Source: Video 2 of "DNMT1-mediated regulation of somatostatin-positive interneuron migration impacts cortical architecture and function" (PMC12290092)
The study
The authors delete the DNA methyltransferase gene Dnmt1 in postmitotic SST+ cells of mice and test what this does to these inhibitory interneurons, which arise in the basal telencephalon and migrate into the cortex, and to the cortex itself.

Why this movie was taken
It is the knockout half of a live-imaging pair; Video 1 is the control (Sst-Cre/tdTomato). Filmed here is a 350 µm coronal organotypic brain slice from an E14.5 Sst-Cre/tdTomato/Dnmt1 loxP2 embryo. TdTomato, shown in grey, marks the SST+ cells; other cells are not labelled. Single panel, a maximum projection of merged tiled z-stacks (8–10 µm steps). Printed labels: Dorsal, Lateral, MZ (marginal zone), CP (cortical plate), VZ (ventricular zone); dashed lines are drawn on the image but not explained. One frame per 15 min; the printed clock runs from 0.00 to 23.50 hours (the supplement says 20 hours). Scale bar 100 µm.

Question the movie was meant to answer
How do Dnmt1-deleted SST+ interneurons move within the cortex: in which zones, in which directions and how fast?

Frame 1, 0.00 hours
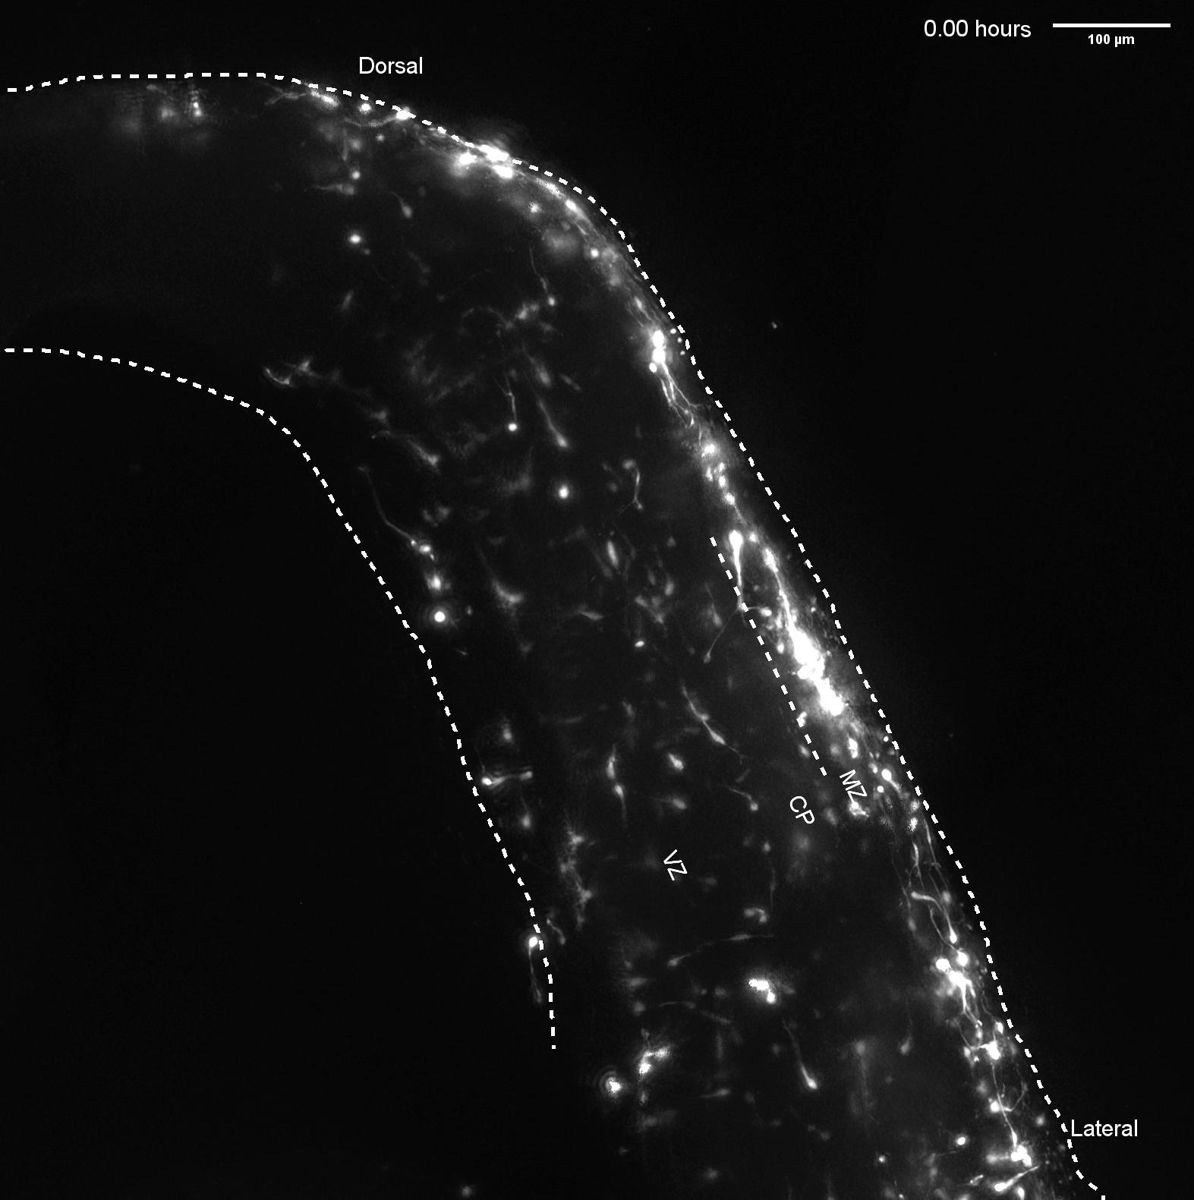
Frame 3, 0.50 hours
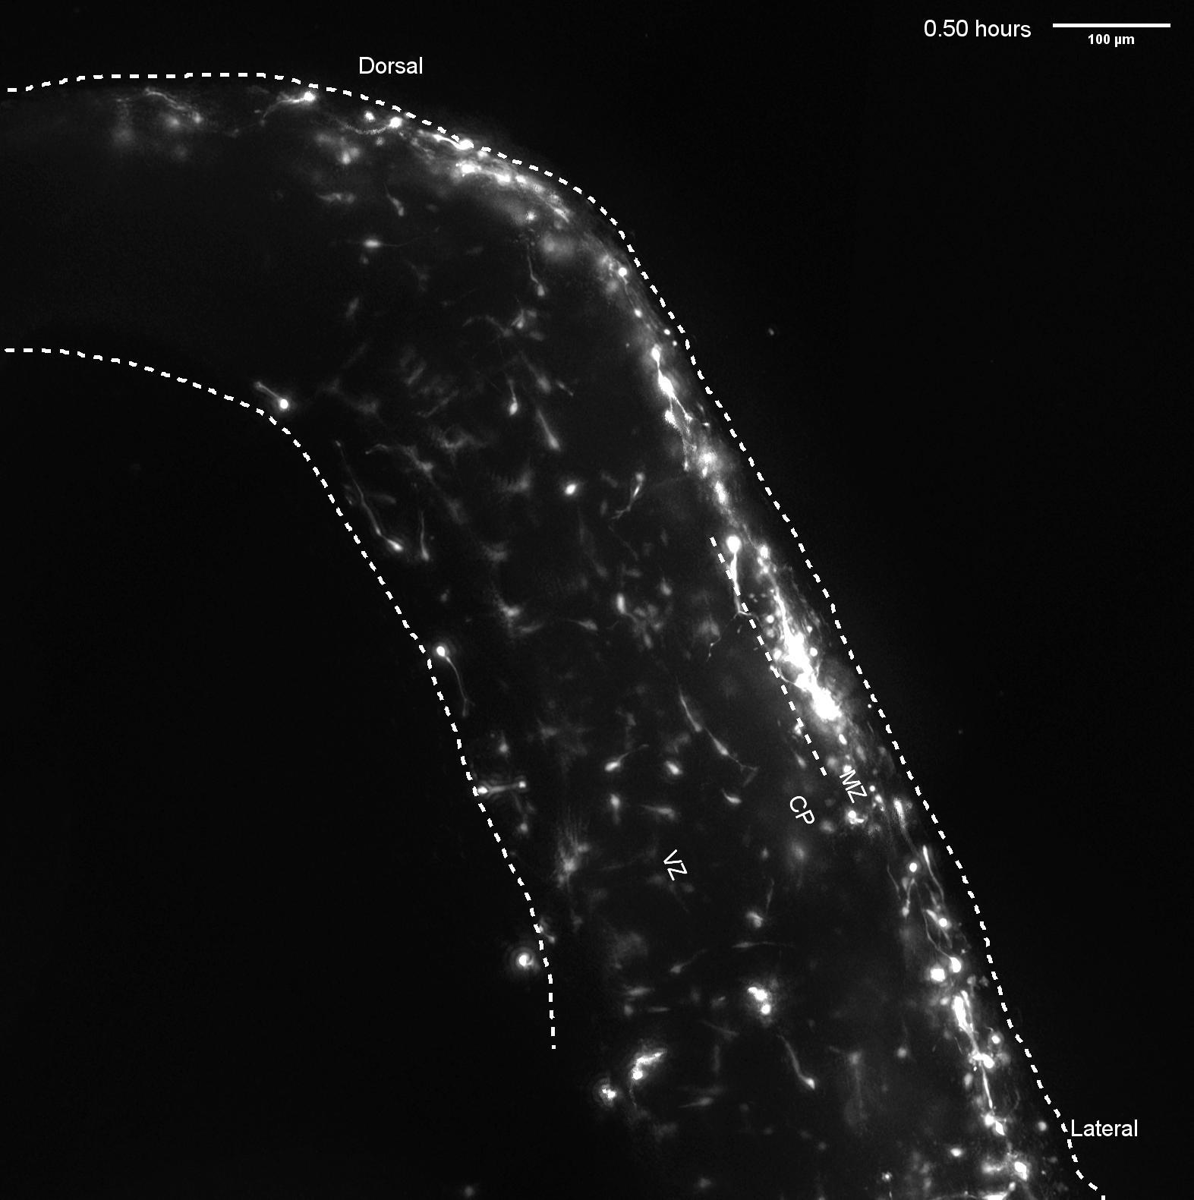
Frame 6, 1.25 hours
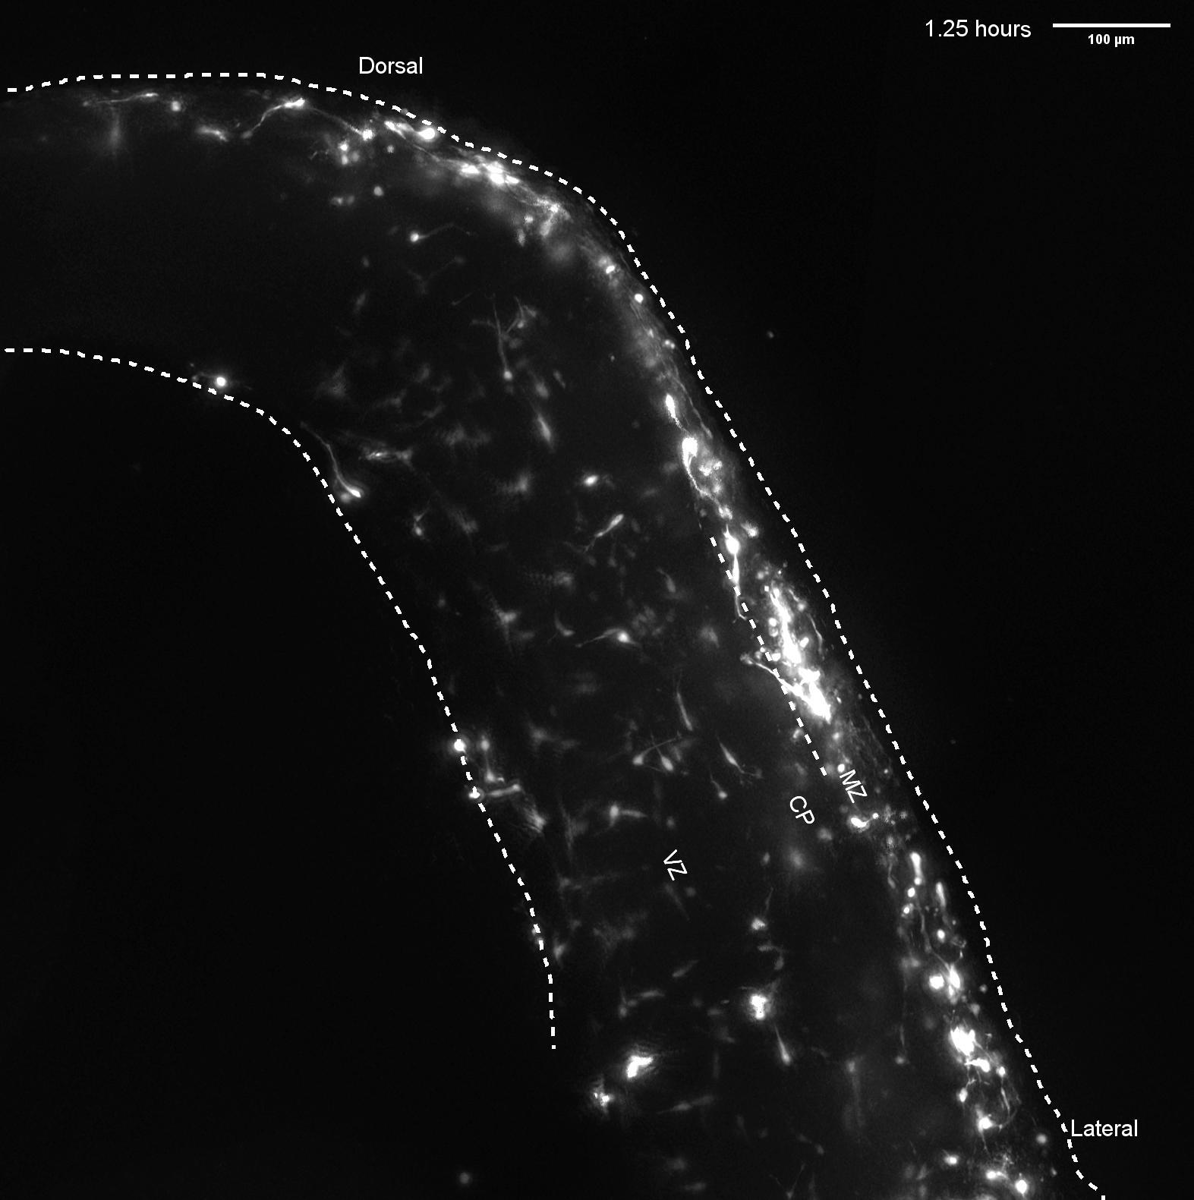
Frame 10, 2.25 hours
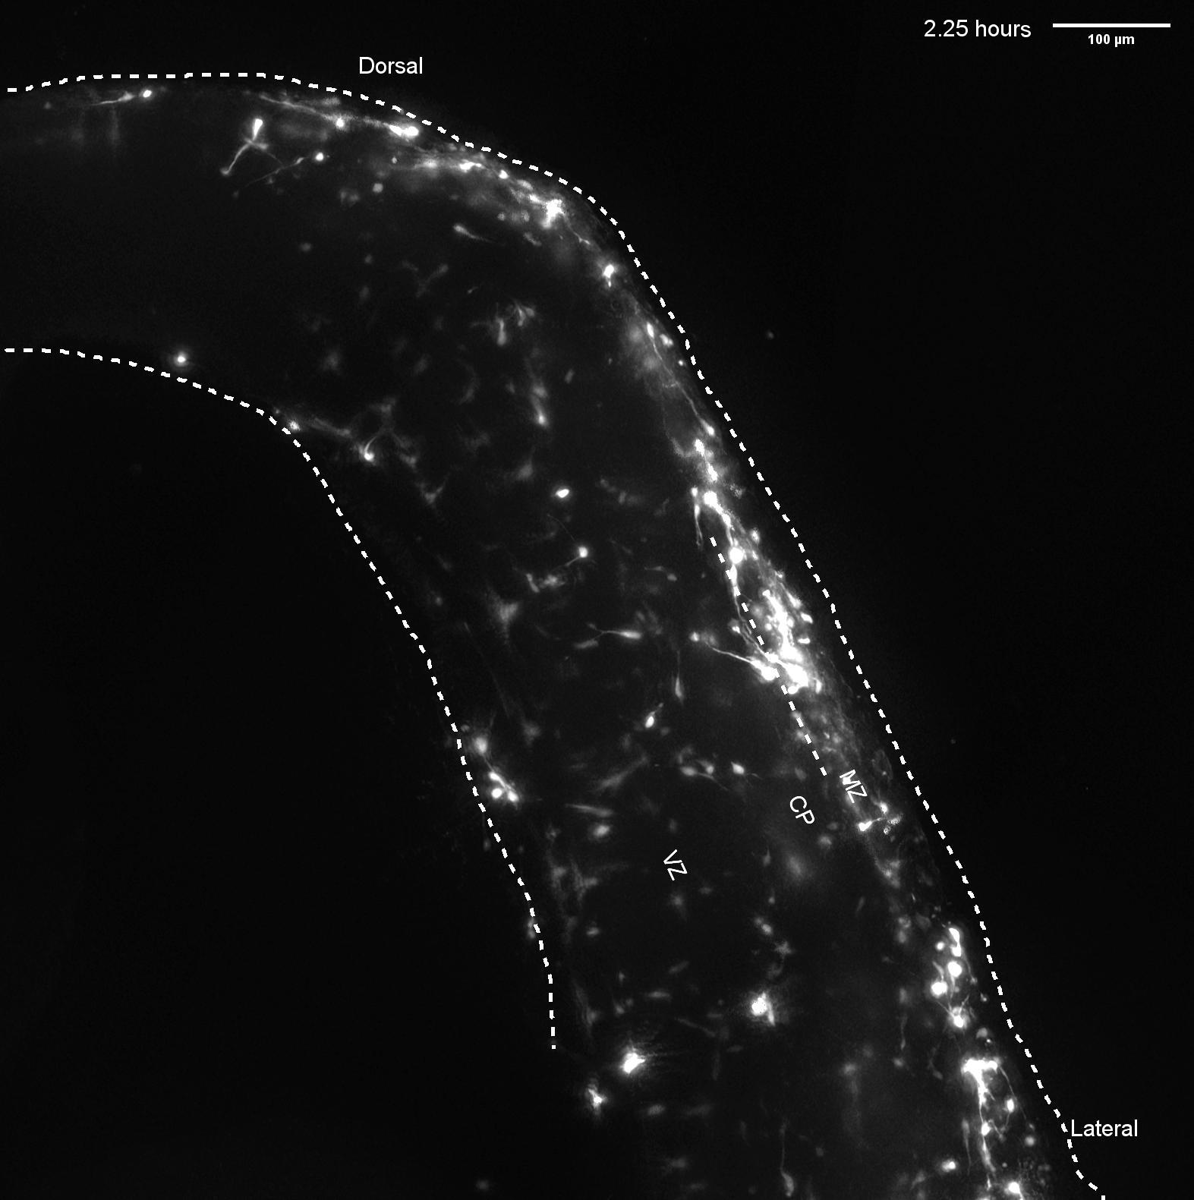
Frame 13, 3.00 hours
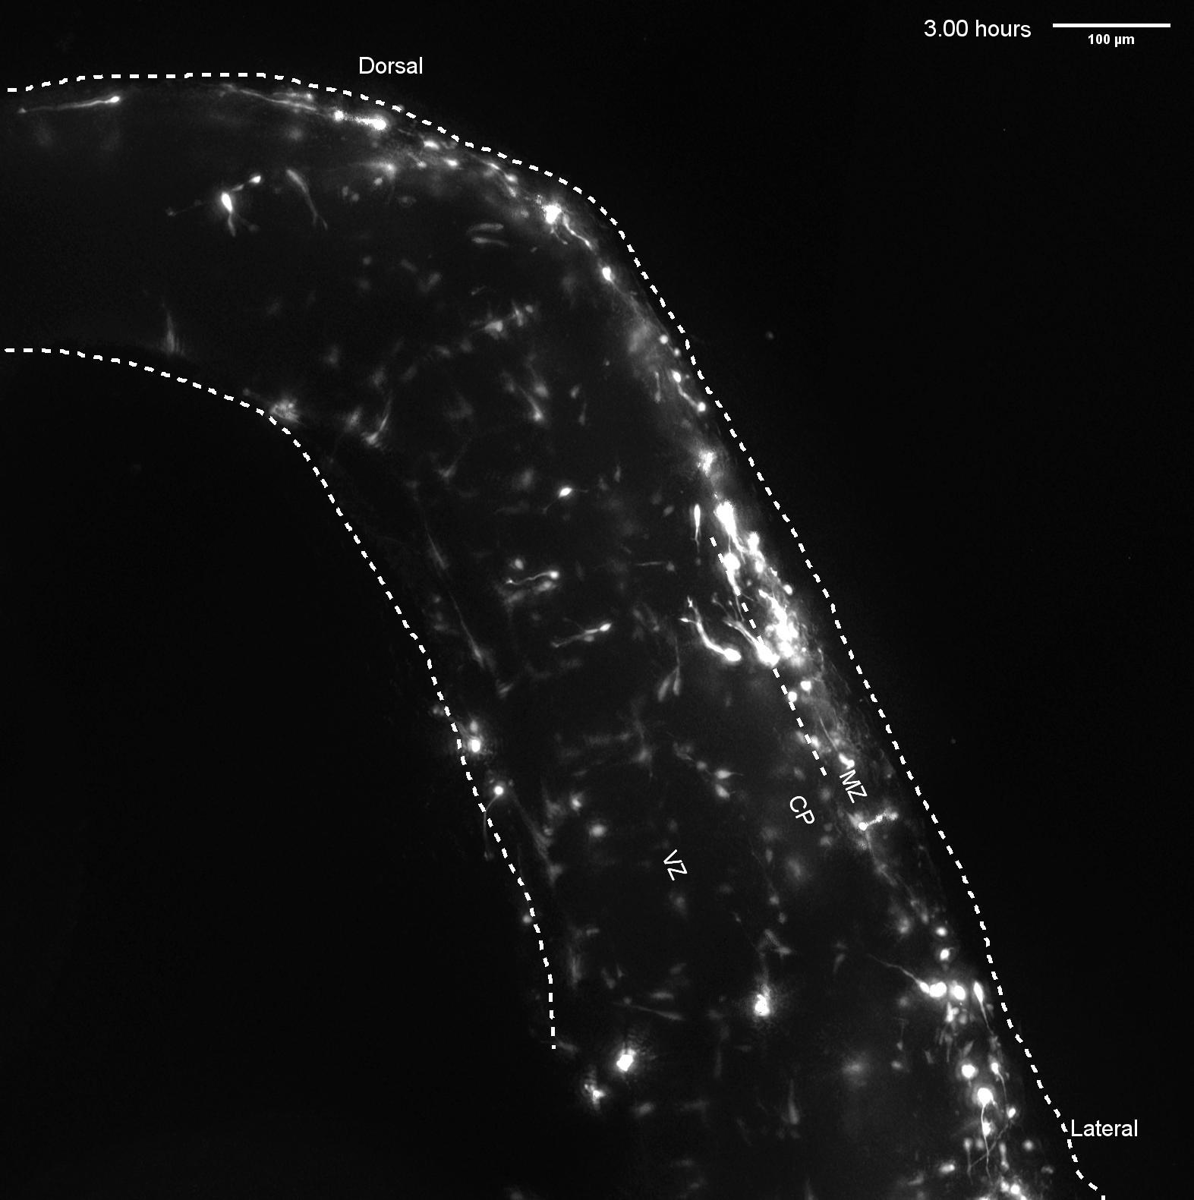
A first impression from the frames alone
Excess mobility in the knockout may be confined to cells outside the MZ. From the spot tracking reported in my summary: one-hour steps above 15 µm are similar in the MZ (47% knockout, 39% control) but more frequent in the CP (36% against 15%) and deep wall (33% against 7%). A zone-restricted effect would suggest that Dnmt1 loss leaves the tangential motor intact but alters stopping, settling or cue response after MZ exit. The frames support persistent movement and repeated repolarisation outside the MZ, but the control is not shown here. One slice per genotype, projection and automatic linking leave slice level, density or health as alternatives.

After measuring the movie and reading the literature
Knockout cells stay mobile outside the surface stream
In one knockout and one control brain slice, inhibitory neurons in the surface stream move almost alike, while deeper in the wall more knockout than control cells keep moving; the paper already largely reports this, and an unusually still control slice may exaggerate it.

First, the limits: there is one slice per genotype, so no test here can assign the difference to the gene. Replicate embryos, 3D curated tracks and matched slice levels are not available.

Interneurons reach the embryonic cortex in a surface stream, the marginal zone, then turn inward. The first reader proposed that knockout cells are unusually mobile only outside that stream. The pattern is in the pixels. One-hour steps above 15 µm made up 33% in the knockout marginal zone against 27% in the control, 22% against 8% in the cortical plate and 27% against 2% deeper, in the same order in six of six settings. A tracker-free autocorrelation agrees, and synthetic moving cells were recovered in every zone. 'Confined' is too strong: the marginal-zone excess is 6 points, interval 2 to 11, and the plate-minus-marginal contrast is borderline when all cells are used.

Of tracks lasting six hours, 41 of 66 knockout but 8 of 45 control tracks below the marginal zone were moving, against 87 of 98 and 44 of 55 inside it. Speed while moving was 20-23 µm/h in all four groups, which fits the reader's idea that stopping, not the motor, differs. But that speed depends on a cutoff and eight control tracks, and in the deep wall the fast steps of motile tracks were larger in the knockout (26.7 against 18.2 µm). Stopping and cue response are untested.

The bigger doubt is which slice is odd. Control cells deep in the wall are nearly still from the first hours and some round into fixed clusters. Published wild-type interneurons, two days older and differently labelled, move 40-62 µm/h in plate and ventricular zone. The control wall is thinner. The contrast does survive restriction to elongated cells and to the early lateral region. I infer that slice differences inflate a real effect.

The paper largely reports that effect: pace enhanced, 'particularly' for radially migrating cells and cells in the plate, with about 22 against 34 µm/h there and about 25 against 34 overall, in several embryos (radial). It shows no marginal-zone plot and no pause split, and tracks only cells migrating at least six hours. Its plots imply a smaller but non-zero marginal-zone excess. The nearest mechanism in print is Ccp1 loss, which shortens interneuron pauses at unchanged average speed.

Verdict: observation confirmed in this slice pair, in essence already in the source; the pausing reading stays open. Pause statistics by zone from the authors' replicate tracks would decide it.

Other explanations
1. Slice health, level or geometry alone. FOR: one slice per genotype; wall 155-282 µm CT v 222-401 KO; some CT CP/deep cells withdraw processes and round into fixed clusters by frames 36-48; CT deep steps 2% from the first 7 h; E16 wild-type CP/VZ cells are fast. AGAINST: CT MZ in the same slice moves; contrast survives in elongated surrounds and in the lateral region in the first 7 h (CP 18 v 3%, deep 34 v 2%, MZ 30 v 31%); direction replicates in the paper. About 0.3 as sole cause, 0.75 as contributor.
2. Uniform speed-up, MZ included. FOR: the paper's whole-cortex velocity is up (Fig. 3n); MZ excess of 6.4 points here. AGAINST: ghosts recovered at 90-96% in the MZ, tracker-free MZ difference small. About 0.2.
3. Linking or brightness artefact. AGAINST: 6 of 6 settings, bright-only, autocorrelation, ghosts. About 0.03.
4. Different cells sampled deep (423 KO v 305 CT spots/mm2). Not excluded; about 0.25.
5. Intact motor, altered stopping (the reader's reading). FOR: moving speed 22.2 v 22.8 below the MZ. AGAINST: truncated by the cutoff, only 8 CT moving tracks; deep 90th-percentile step 26.7 v 18.2 µm; the paper's selected 6-h migrating cells are faster. About 0.2.

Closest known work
Nearest: PMC12290092 (source, opened): same direction and emphasis on CP-VZ; lacks an MZ-only plot and a moving fraction, and whole-cortex velocity is also raised. All that is left as new is that split, in one slice per genotype.
PMC5847171 (Ccp1 loss in cortical interneurons, passages opened): shorter pauses, unchanged average speed, more interneurons recruited, progenitor output changed. Same: pausing as the controlled variable. Differs: gene, E13.5, not split by zone in the passages read.
PMC1950908 (wild-type E16 slices, passages opened): 40-46 µm/h in CP, 51-62 in VZ. Differs: wild type, Dlx5/6 label, later age. It makes the control slice here look slow.
PMC4103172 (EphB1/ephrin-B3), PMC6373371, PMC3401901: listings only, not opened.

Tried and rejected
Not run or not possible: replicate embryos, blinded hand-curated 3D tracks, matched slice level, and a moving-speed comparison free of the cutoff. Drift and saturation (0.3-0.4% of pixels, similar in both) do not explain the contrast. KO frame 40 removed. Six link settings, bright-only, relative-depth fifths (KO 33/24/29/25/25%, CT 28/17/6/5/0%), time thirds and position bins, elongated v round surrounds: none abolishes it, though the CP-minus-MZ interval touches zero in two of three versions. Checks returned nothing (replaced by 19); a check failed part-way (rerun as 34). Local coherence is only a proxy for having processes.

